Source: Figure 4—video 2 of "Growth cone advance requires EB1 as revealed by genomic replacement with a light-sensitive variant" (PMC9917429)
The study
The authors edit the EB1 gene in human induced pluripotent stem cells, inserting a light-sensitive LOV2/Zdk1 module to make π-EB1. EB1 is an adaptor that recruits other proteins to growing microtubule ends. Blue light splits π-EB1 into two halves, inactivating it locally and reversibly. The cells are differentiated into cortical i3Neurons to test what EB1 does in developing neurites.

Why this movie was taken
It is a long-term test of a neurite meeting a fixed zone of blue light. One π-EB1 neurite, with a growth cone at its tip, grows along a laminin path (given as a 10 µm wide stripe in the related figure). The caption does not say whether this cell also lacks EB3. Single phase contrast panel, no fluorescent marker; the neurite enters from the left. The blue vertical band at right marks the light-exposed region. The printed clock (hours:minutes:seconds) runs from 0:00:00 to 9:06:00. Scale bar 10 µm. No control cell is shown.

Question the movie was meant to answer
How does the growth cone behave over several hours as it grows toward a region where EB1 is inactivated by light?

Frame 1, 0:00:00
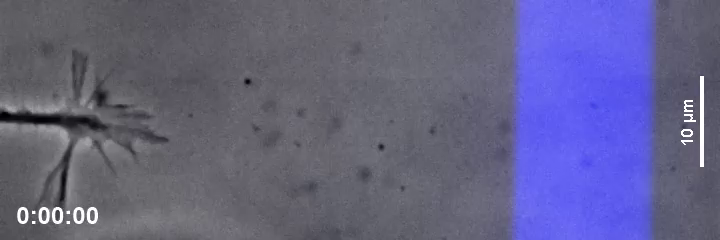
The growth cone of this human i3Neuron is the motile tip that lengthens the neurite, and it is exploring the laminin path with EB1 presumably still intact. Its leading tip lies nearly 40 µm short of the illuminated zone, which is about 15 µm deep. The neurite shaft, dense in phase contrast and normally packed with bundled microtubules and organelles, ends in a thin, paler veil from which filopodia several micrometres long radiate forward and to both sides. The longest side filopodia probably reach past the adhesive stripe.

In growth cones generally, actin polymerisation pushes out filopodia and lamellipodia, integrins grip laminin and resist actin retrograde flow, and dynamic microtubules invade from the central domain. Microtubules that persist there bring in membrane and cargo and consolidate the advance into new shaft. EB1 tracks their growing plus ends and recruits partners that can link them to actin and the cortex.

Blue light splits π-EB1, so those partners should lose their plus-end anchor only in the part of the cell inside the zone, while microtubules can still polymerise. The test is whether a growth cone can advance without that recruitment. Neither microtubules nor EB1 is labelled, so only growth cone shape and progress can report the effect.

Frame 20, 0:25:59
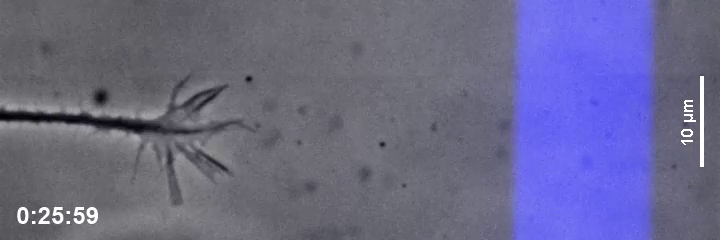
The growth cone is advancing steadily while outside the light and turning the ground it has covered into neurite shaft. Its foremost tip gains about 10 µm in 26 minutes, roughly 0.4 µm/min, and now lies about 28 µm from the zone. Most of this gain comes in the first 14 minutes. The tip then almost stalls for about 8 minutes before a slender leading process reaches forward again.

The cone repeatedly replaces its filopodia. A webbed veil spread sideways at about 4 minutes and was gone by 8, as expected if most actin-based probes retract. Behind them, the side filopodia of the original cone have disappeared, and a narrow, dense shaft occupies that stretch. Probably microtubules have advanced and bundled there as actin protrusion at the flanks is suppressed. A clear vacuole in the central domain at 4 minutes, perhaps a macropinosome, did not last. This is the cell's own pre-exposure baseline.

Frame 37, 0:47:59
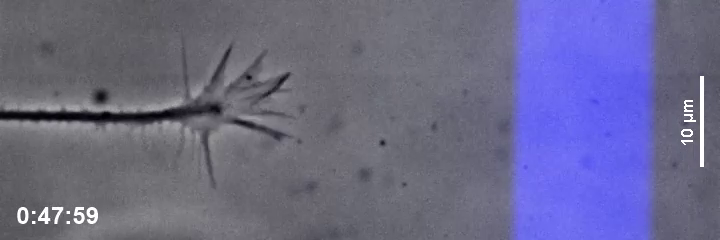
The growth cone is still advancing outside the light, but engorgement, the filling of the cone with dense central cytoplasm, now outpaces extension of its edge. The foremost tip gains about 5 µm in 22 minutes, half the earlier rate, and lies about 23 µm from the zone. Most of that gain comes by 34 minutes, and the edge then holds for about 10 minutes before a small further advance. During that pause the dense core keeps moving forward, ending about 6–7 µm ahead of its earlier position as a blunt rod.

The cone also selects among its probes. A thick process on the lower flank at 30 minutes has thinned by 34, while the core extends along the upper-forward process. Probably microtubules and organelles entered where adhesion and actin allowed them to persist, as in other growth cones, though neither is labelled. At the rear, side filopodia thin as the shaft forms. So pauses of the leading edge are normal before exposure, and a brief stop in the zone would not by itself implicate EB1.

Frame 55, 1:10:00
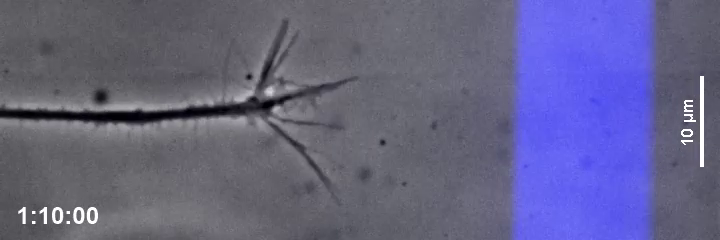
The growth cone, still outside the light, advances by trying one route, abandoning it and committing to another. At 0:56 the dense central cytoplasm bends into a thick lower-forward process. By 1:00 that process is thin again and the core has become a blunt knob, which then straightens along the neurite axis and by 1:10 runs into the forward process. Probably microtubules entered the lower branch, failed to stabilise and were captured in the forward one; a transient shift of organelles or actin bundles could look similar.

Core and edge now advance together, about 6 µm each in 22 minutes, so the lag seen earlier has not continued. The edge's largest step comes in the last 4 minutes, leaving its tip about 17 µm from the zone. Meanwhile the pale veil has shrunk, leaving a few stout spikes, and most rear filopodia have faded beside the new shaft. Redirection and veil loss therefore belong to this cell's baseline and would not by themselves signal EB1 inactivation.

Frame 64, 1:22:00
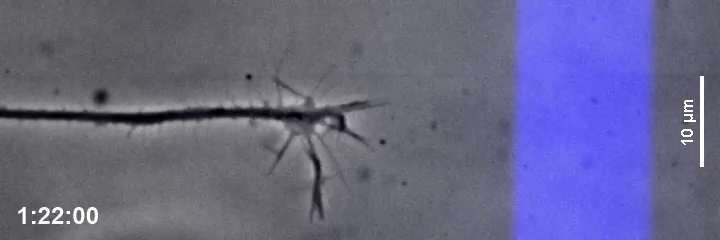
The growth cone, still outside the light, rebuilds the actin-rich veil it had nearly lost and draws its dense core into the reoccupied ground. The leading filopodium reaches forward by 1:12, but the front is about 5 µm back by 1:14. Meanwhile a pale web spreads along the forward and lower flank, so the earlier veil loss was reversible. The core pushes into this web from about 1:16, gaining roughly 4 µm overall. By 1:20 the web has broken into separate spikes.

The foremost edge nets only about 3 µm in 12 minutes, within the baseline range, and lies about 14 µm from the zone.

The thick upper processes thin, while a lower one darkens from 1:18 into a side arm nearly 10 µm long. Microtubules may have entered it, as in an early branch, though bundled actin could look similar. The forward core ends in a dense hook around a small gap, so two routes now compete.

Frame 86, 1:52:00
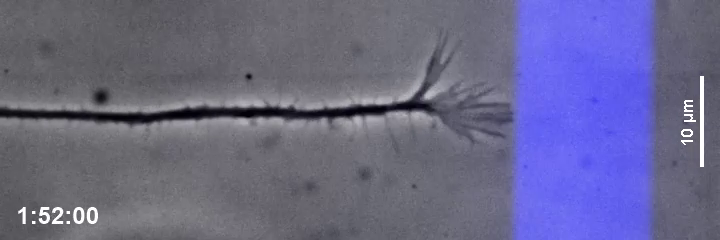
The growth cone makes its fastest sustained advance so far and brings its actin-rich edge to the border of the light. The foremost filopodia gain about 14 µm in 30 minutes, at 0.3–0.4 µm/min until 1:42 and then about 0.6–0.7 µm/min. The dense core barely moves until 1:36, then gains roughly 9 µm in 16 minutes, so consolidation follows veil spreading.

The dark side arm thins by 1:28, becomes a pale fork by 1:32 and then withdraws, and the hook also disappears, so neither matured into a branch. From 1:36 to 1:46 filopodia radiate widely. By 1:52 the long lower ones are gone and dense shaft fills that stretch, probably with bundled microtubules behind.

The cone now splits between an upper arm and a forward fan. Only the fan's tips touch the zone. The core remains about 9–10 µm short of it, so most growing microtubule ends presumably still carry intact EB1, and the split cannot readily be attributed to the light.

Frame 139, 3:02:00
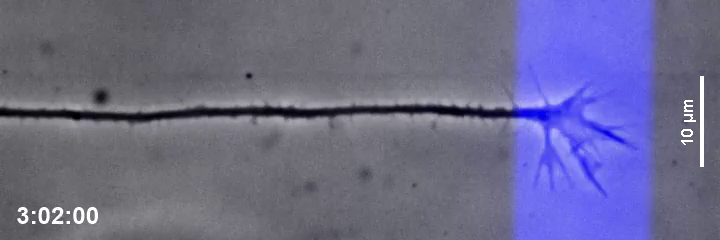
The growth cone carries its dense core into the light, so local EB1 inactivation has not stopped it at the border. Until about 2:16 the core stays roughly 9 µm short while the cone tests several routes. It then advances about 13 µm in 46 minutes, near 0.3 µm/min and within its baseline range, to end about 4 µm inside. The leading filopodia, which dip in and out of the zone until 2:16, now reach about 13 µm deep, close to the far border.

The upper arm is reduced to one spike by 2:38 and is gone by 2:50, leaving a single smooth shaft, so the earlier split is resolved.

Within the zone, actin protrusion evidently continues. By 3:02 the cone has opened into separate spikes and arms spanning about 14 µm, probably partly off the laminin. Microtubules may still polymerise or be pushed in with the shaft. The core has been exposed for only about 15 minutes and similar splaying occurred outside, so a slower EB1 effect remains possible.

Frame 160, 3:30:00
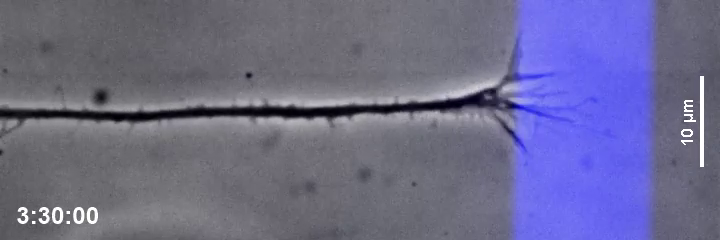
The growth cone now retracts out of the light, its first large withdrawal of the dense core. Until 3:08 it still advances: the core reaches about 7–8 µm into the zone and filopodia briefly touch or pass the far border. At 3:12 it narrows to a few processes, then the core pulls back about 12 µm in 8 minutes, roughly 1.5 µm/min and several times its advance rate, stopping about 4 µm short of the zone.

The shaft stays straight and thickens behind the cone, suggesting that its contents were drawn back. Pale filopodia remain stretched through the zone, probably still attached like retraction fibres, so adhesion was not wholly lost. Without EB1's recruits, microtubules may no longer resist actomyosin tension.

Outside, where π-EB1 should reassemble, the cone reopens a veil by 3:26 and its core regains about 2 µm by 3:30. This strengthens the case for a delayed EB1 effect, but one retraction could be spontaneous or a light response unrelated to EB1.

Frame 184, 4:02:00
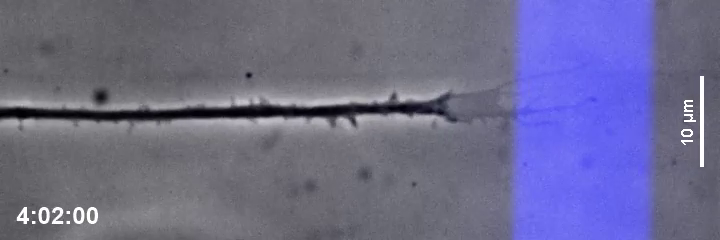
The growth cone tries the light again, fails to consolidate there and retracts a second time. By 3:40 its dense core regains the border and a thick dark process reaches about 8 µm into the zone. That process pales by 3:46, and by 3:56 the core has withdrawn about 7 µm, roughly 0.4–0.5 µm/min, slower than the first retraction. It then nearly stops, so the earlier recovery was brief.

The cone's periphery does not retreat with it. A thin pale sheet and fine processes still span from the forked core into the light, probably held by laminin adhesions after denser contents left. This fits microtubules failing to persist in the zone without EB1's recruits, though much of the withdrawal occurs outside, where π-EB1 should reassemble.

Meanwhile the unlit shaft sends out transient side processes, upper at 3:36 and lower at 3:52, each withdrawn to a stub. Protrusive activity may be redirected backward, but neither becomes a branch.

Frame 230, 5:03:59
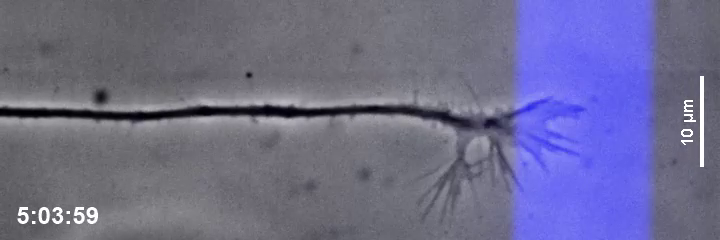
The growth cone completes its second retraction, rebuilds outside the light and begins a third attempt to enter. After the brief pause near 4:02 the dense core withdraws another 9–10 µm, to about 17 µm short of the zone by 4:16, then turns round within a few minutes. The abandoned pale sheet narrows to thin strands, with its adhesions probably letting go gradually.

By 4:32 new processes burst from the core, including a thick lower one, and by 4:44 filopodia span over 20 µm, probably well beyond the laminin. The core then bends toward the lower fan and regains about 14 µm between 4:18 and 5:04, near its baseline 0.3 µm/min. A thickened stretch of shaft, which slid rearward with the withdrawal until about 4:32, now moves forward about 7 µm by 5:02. Shaft contents therefore seem to shift back and forth with the tip; in other axons the cytoskeleton also flows forward in bulk during growth (PMC6275320). The neurite remains competent to grow where π-EB1 should be reassembled, which argues against lasting damage.

The core is now 2–3 µm from the border and forward arms reach 7–8 µm into the light, while a lower fan persists mostly outside. Protrusion again does not require local EB1; whether the core can consolidate there is untested this time.

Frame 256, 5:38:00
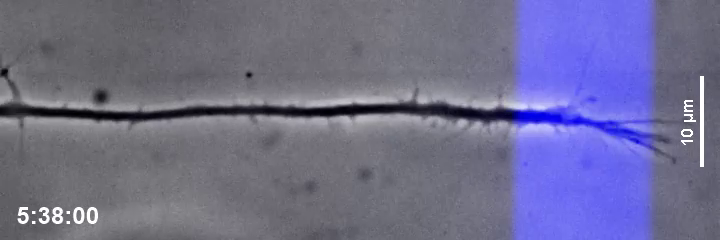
The growth cone commits to the lit route and carries its dense core back into the zone, but the advance slows and then stalls. The lower fan, outside the light, thins to a few processes by 5:08 and is gone by 5:16, leaving a dense shaft with short spikes. The core gains about 6 µm in those 12 minutes, then 3–4 µm by 5:32, when it lies about 8 µm deep. By 5:38 it has gained nothing more and may have slipped back slightly. This matches the depth of the first entry.

Actin protrusion stays vigorous: filopodia spread widely at 5:16–5:20, and the foremost end 2–3 µm past the far border. Yet the cone has narrowed to a thin forward bundle, as it did before the first retraction. Microtubules probably fail to follow these probes without EB1's recruits, but ordinary pauses look similar.

Far back, the unlit shaft sends a long lower process at 5:32, then a thicker upper one by 5:38, again suggesting that protrusion may be redirected backward.

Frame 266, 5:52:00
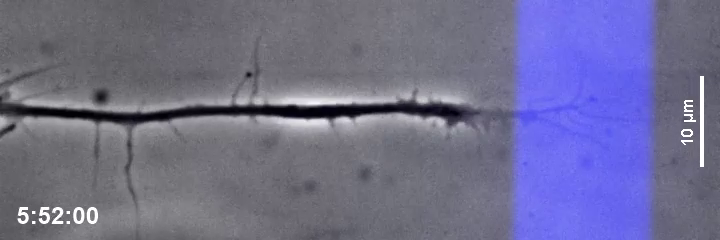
The growth cone collapses out of the light a third time, so the stall at 5:38 was the prelude to withdrawal. At 5:40 the core still holds 7–8 µm deep while the forward processes merge into one thick bundle past the far border. By 5:44 the core has pulled back about 11 µm, nearly 3 µm/min and faster than the first retraction. It then creeps back to about 5 µm short of the zone by 5:52.

Thin strands remain stretched through the zone, and the unlit shaft end thickens, as if dense contents withdrew while adhesions held. Probably actomyosin tension overcomes microtubules lacking EB1's recruits. Three retractions, two from a similar depth, make chance less likely, but light damage remains uncontrolled.

From 5:48 the unlit shaft sprouts several side processes 20–40 µm behind the core, one reaching about 12 µm by 5:52. This supports protrusion being redirected backward, but none is yet a stable branch.

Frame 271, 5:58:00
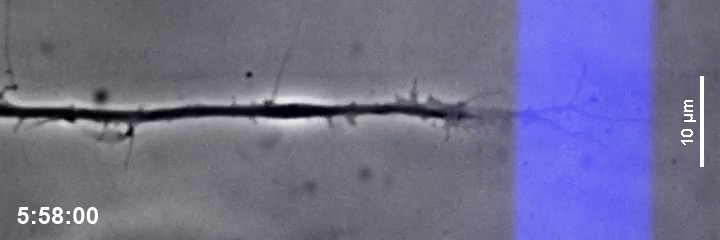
The growth cone has finished its third collapse and pauses outside the light, while the contents drawn back from the tip form a swelling that moves along the shaft toward the cell body. The dense core stays about 5–6 µm short of the zone, with only short spikes and, by 5:58, a fine upper-forward process of about 5 µm. The abandoned strands still stretch through the zone, so adhesion outlasts the loss of dense contents.

The shaft that thickened next to the tip during the collapse has already thinned there. A thickened stretch about 6–8 µm long now lies roughly 17–19 µm behind the core, its middle shifting 2–3 µm rearward in these 6 minutes. It is probably cytoplasm, membrane and perhaps buckled microtubules displaced by the retraction.

The side processes of the unlit shaft prove short-lived. Far back, a fan up to about 8 µm long appears on the upper flank at 5:54, and most of it is gone by 5:58. The 12 µm lower process holds until 5:54, then shortens to about 6 µm, with a dark swelling moving toward its base, probably cytoplasm reeled back into the shaft. Backward redirection of protrusion remains plausible, but no stable branch has formed, even where π-EB1 should be intact.

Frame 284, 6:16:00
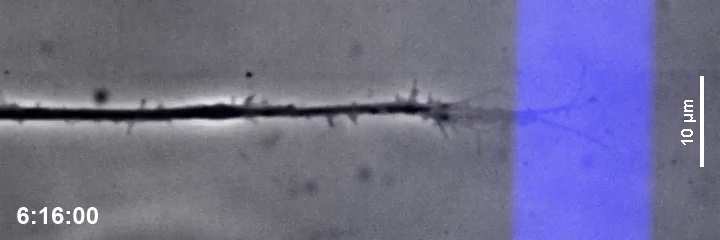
The growth cone stays inactive outside the light and slips slightly further back, while the burst of side protrusion dies down. Its dense core creeps back about 2 µm, mostly by 6:10, then holds 7–8 µm short of the zone, so π-EB1 reassembly outside the light has not brought quick recovery.

Within the shaft, a swelling travels about 8–9 µm toward the cell body, near 0.5 µm/min, leaving a thinner shaft ahead of it. Short spikes nearer the tip stay in place, so the shaft's contents are moving rather than the whole shaft sliding. This is probably excess cytoplasm, membrane and organelles from the collapse being redistributed, perhaps by actomyosin contraction.

The lower process is gone by 6:00 and the long upper one by 6:04; a new lower one at 6:10 is gone by 6:12. Backward redirection was therefore transient. The forked strands persist in the light, but the one reaching the far border disappears, suggesting that adhesions release gradually.

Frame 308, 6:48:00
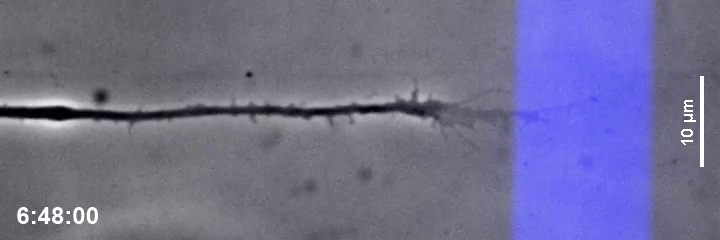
The neurite tip stays paused outside the light while its shaft keeps shedding surplus contents toward the cell body. The dense core holds 7–8 µm short of the zone, now about an hour after the third collapse, whereas after the second it turned round within a few minutes of its rearmost point. Since π-EB1 should be reassembled here, the delay probably reflects lost material or adhesion, though cumulative stress is possible.

The shaft swelling moves another 18 µm or so rearward at 0.5–0.7 µm/min. A lower spike keeps its place as the swelling passes, which strengthens the case for contents moving through an anchored shaft. This is far slower than typical motor-driven organelle transport, so a contractile wave or bulk redistribution is more likely. The shaft left behind is thinner.

Actin protrusion continues weakly, with fine processes around the tip and brief side filopodia at 6:36 and 6:42. The lower strand in the light fades by about 6:26–6:32 and the upper by 6:48, leaving mainly a short remnant just inside the border, as adhesions probably release gradually.

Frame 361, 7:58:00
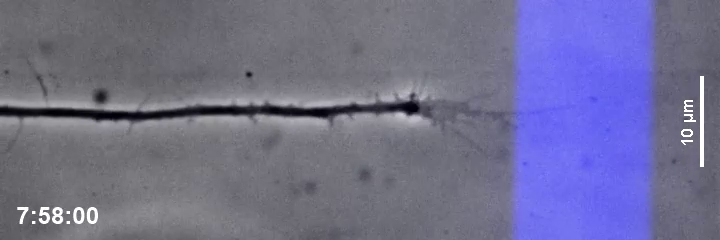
The growth cone slips back further, recovers outside the light, makes a fourth approach and collapses again, this time without its dense core being seen to enter. Until about 6:52 the core holds, then it withdraws 3–4 µm more, to about 12 µm short by 7:00. As it does so, thick, partly webbed processes sprout from its sides, so the long pause was reversible. By 7:12 forward arms reach the border. The core regains about 11 µm by 7:30–7:34, near its baseline rate, and stops about 1 µm short, while arms probe 8–9 µm into the zone.

After 7:40 the core pulls back 6–7 µm within about 4 minutes, roughly 1.5 µm/min and as abruptly as in the first retraction. The shaft rethickens over the 10–15 µm behind it, as if its contents were driven rearward again. By 7:58 the core is a blunt knob about 11 µm short. Thin strands remain stretched into the light, again suggesting that adhesion outlasts loss of contents.

Dynamic microtubules entering the lit arms may have failed to persist without EB1's recruits, leaving the core unsupported. Brief core entry could have been missed between frames, and light stress remains possible. At 7:58 new fine processes appear 30–40 µm back, consistent with backward redirection of protrusion.

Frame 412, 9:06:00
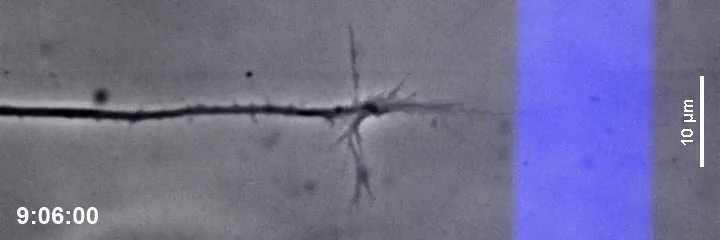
The growth cone ends the movie still outside the light, retreating again while a large side arm grows from the shaft behind it. Its blunt dense core holds about 11 µm short of the zone for nearly an hour. By 8:44 it has become less compact, as if its contents were spreading back along the shaft.

At 8:54–8:56 a fine lower process extends from a long-lived spike on the shaft about 8–9 µm behind the core. It thickens by 8:58, forks by 9:02 and reaches about 10 µm. Over the same minutes dense material drains from the tip, and the core slips about 7 µm back, almost to the arm's base. Contents may therefore be diverted into the arm, possibly with microtubules, although similar arms withdrew earlier. By 9:06 the arm carries a swelling and splayed tips, resembling a small growth cone. An upper process of about 8 µm stands opposite it. The core has crept forward to about 15 µm short, and the long-lived pale sheet ahead has shrunk to a narrow process and a faint strand. Side processes seen farther back at 8:54 are gone.

Over nine hours, actin probes crossed the zone but the dense core never did, consistent with EB1-dependent consolidation. Without an unmodified neurite exposed in the same way, light stress cannot be excluded.

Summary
The growth cone lengthens the neurite by sending out actin-based filopodia and veils, then filling selected ones with dense cytoplasm, presumably carried on microtubules whose growing ends recruit partners through EB1. Outside the light, this human i3Neuron advanced in bouts, switching routes and converting covered ground into shaft, and its filopodia touched the zone by 1:52. Its dense core entered at about 2:46 and reached about 7–8 µm deep, but retracted about 12 µm after 3:12. A second attempt put a thick process into the light at about 3:40, then failed, and the core withdrew to about 17 µm short by 4:16. After rebuilding outside, the core re-entered to a similar depth by 5:32, stalled and collapsed about 11 µm between 5:40 and 5:44. In both deep entries it spent roughly half an hour in the light before collapsing. After a pause of over an hour, a fourth approach stopped at the border near 7:34 and collapsed after 7:40. By 9:06 the core lay about 15 µm short, with large processes extending sideways. Protrusion therefore continued in the light while consolidation failed, probably because microtubules could not persist there without EB1's recruits.

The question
The growth cone approaches normally, probes and partly enters the zone, but repeatedly retracts and never carries its dense core across. The movie answers the behavioural question clearly for this one neurite: see core entry by 3:02, retraction by 3:30, the second failure from 3:40 to 4:16, the third entry and collapse from 5:38 to 5:52, and the failed approach from 7:34 to 7:58. It answers only partly whether EB1 loss is the cause. Growth before exposure and recovery outside the light favour a local, reversible effect. Retraction alone is not specific: in this study's dark movie (Figure 1—video 2) an unexposed π-EB1 EB3-/- neurite also pulled back roughly 15 µm within about 40 minutes, then grew on. The repetition at one boundary is the stronger evidence. With labelled microtubules (Figure 4—video 1), an illuminated π-EB1 EB3-/- neurite retracted and its microtubule bundle buckled, while a control neurite kept advancing in the light. That argues against a general light effect, but it is one pair over 25 minutes. Microtubules are unlabelled here, and no control met this zone.

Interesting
1. Thin strands and a pale sheet stayed in the light after the core withdrew (4:02, 5:58). Adhesion may outlast microtubule support. The persistence is clear, the cause uncertain; the retracting dark neurite also left fine processes ahead of it. Imaging labelled microtubules, actin and paxillin during retraction would test it.

2. Shaft contents moved with the tip's fate. A thickened stretch slid rearward during the second withdrawal, then forward again as the tip regrew (about 4:32 to 5:32). After the third collapse a larger swelling started near the tip at 5:44 and moved toward the cell body, mostly at 0.4–0.7 µm/min, while nearby spikes stayed in place (5:58–6:48). In other axons the cytoskeleton flows forward in bulk, and disrupting microtubule assembly makes distal material retract (PMC6275320). I am confident of the movement, not the mechanism; the swelling could be cytoplasm, membrane or buckled microtubules. Labelling these, with and without blebbistatin, would test it.

3. The unlit shaft sprouted side processes around the third collapse (5:32–5:58), and by 9:06 a large forked arm had grown from a shaft spike behind the core as the core shrank back. Blocked tip growth may redirect protrusion or promote branching. Confidence is low, because most earlier processes withdrew and unexposed neurites in the dark movie also send out side processes. Comparing sprouting rates across many π-EB1 and illuminated control neurites, with labelled microtubules, would show whether the effect is real and whether arms become branches.

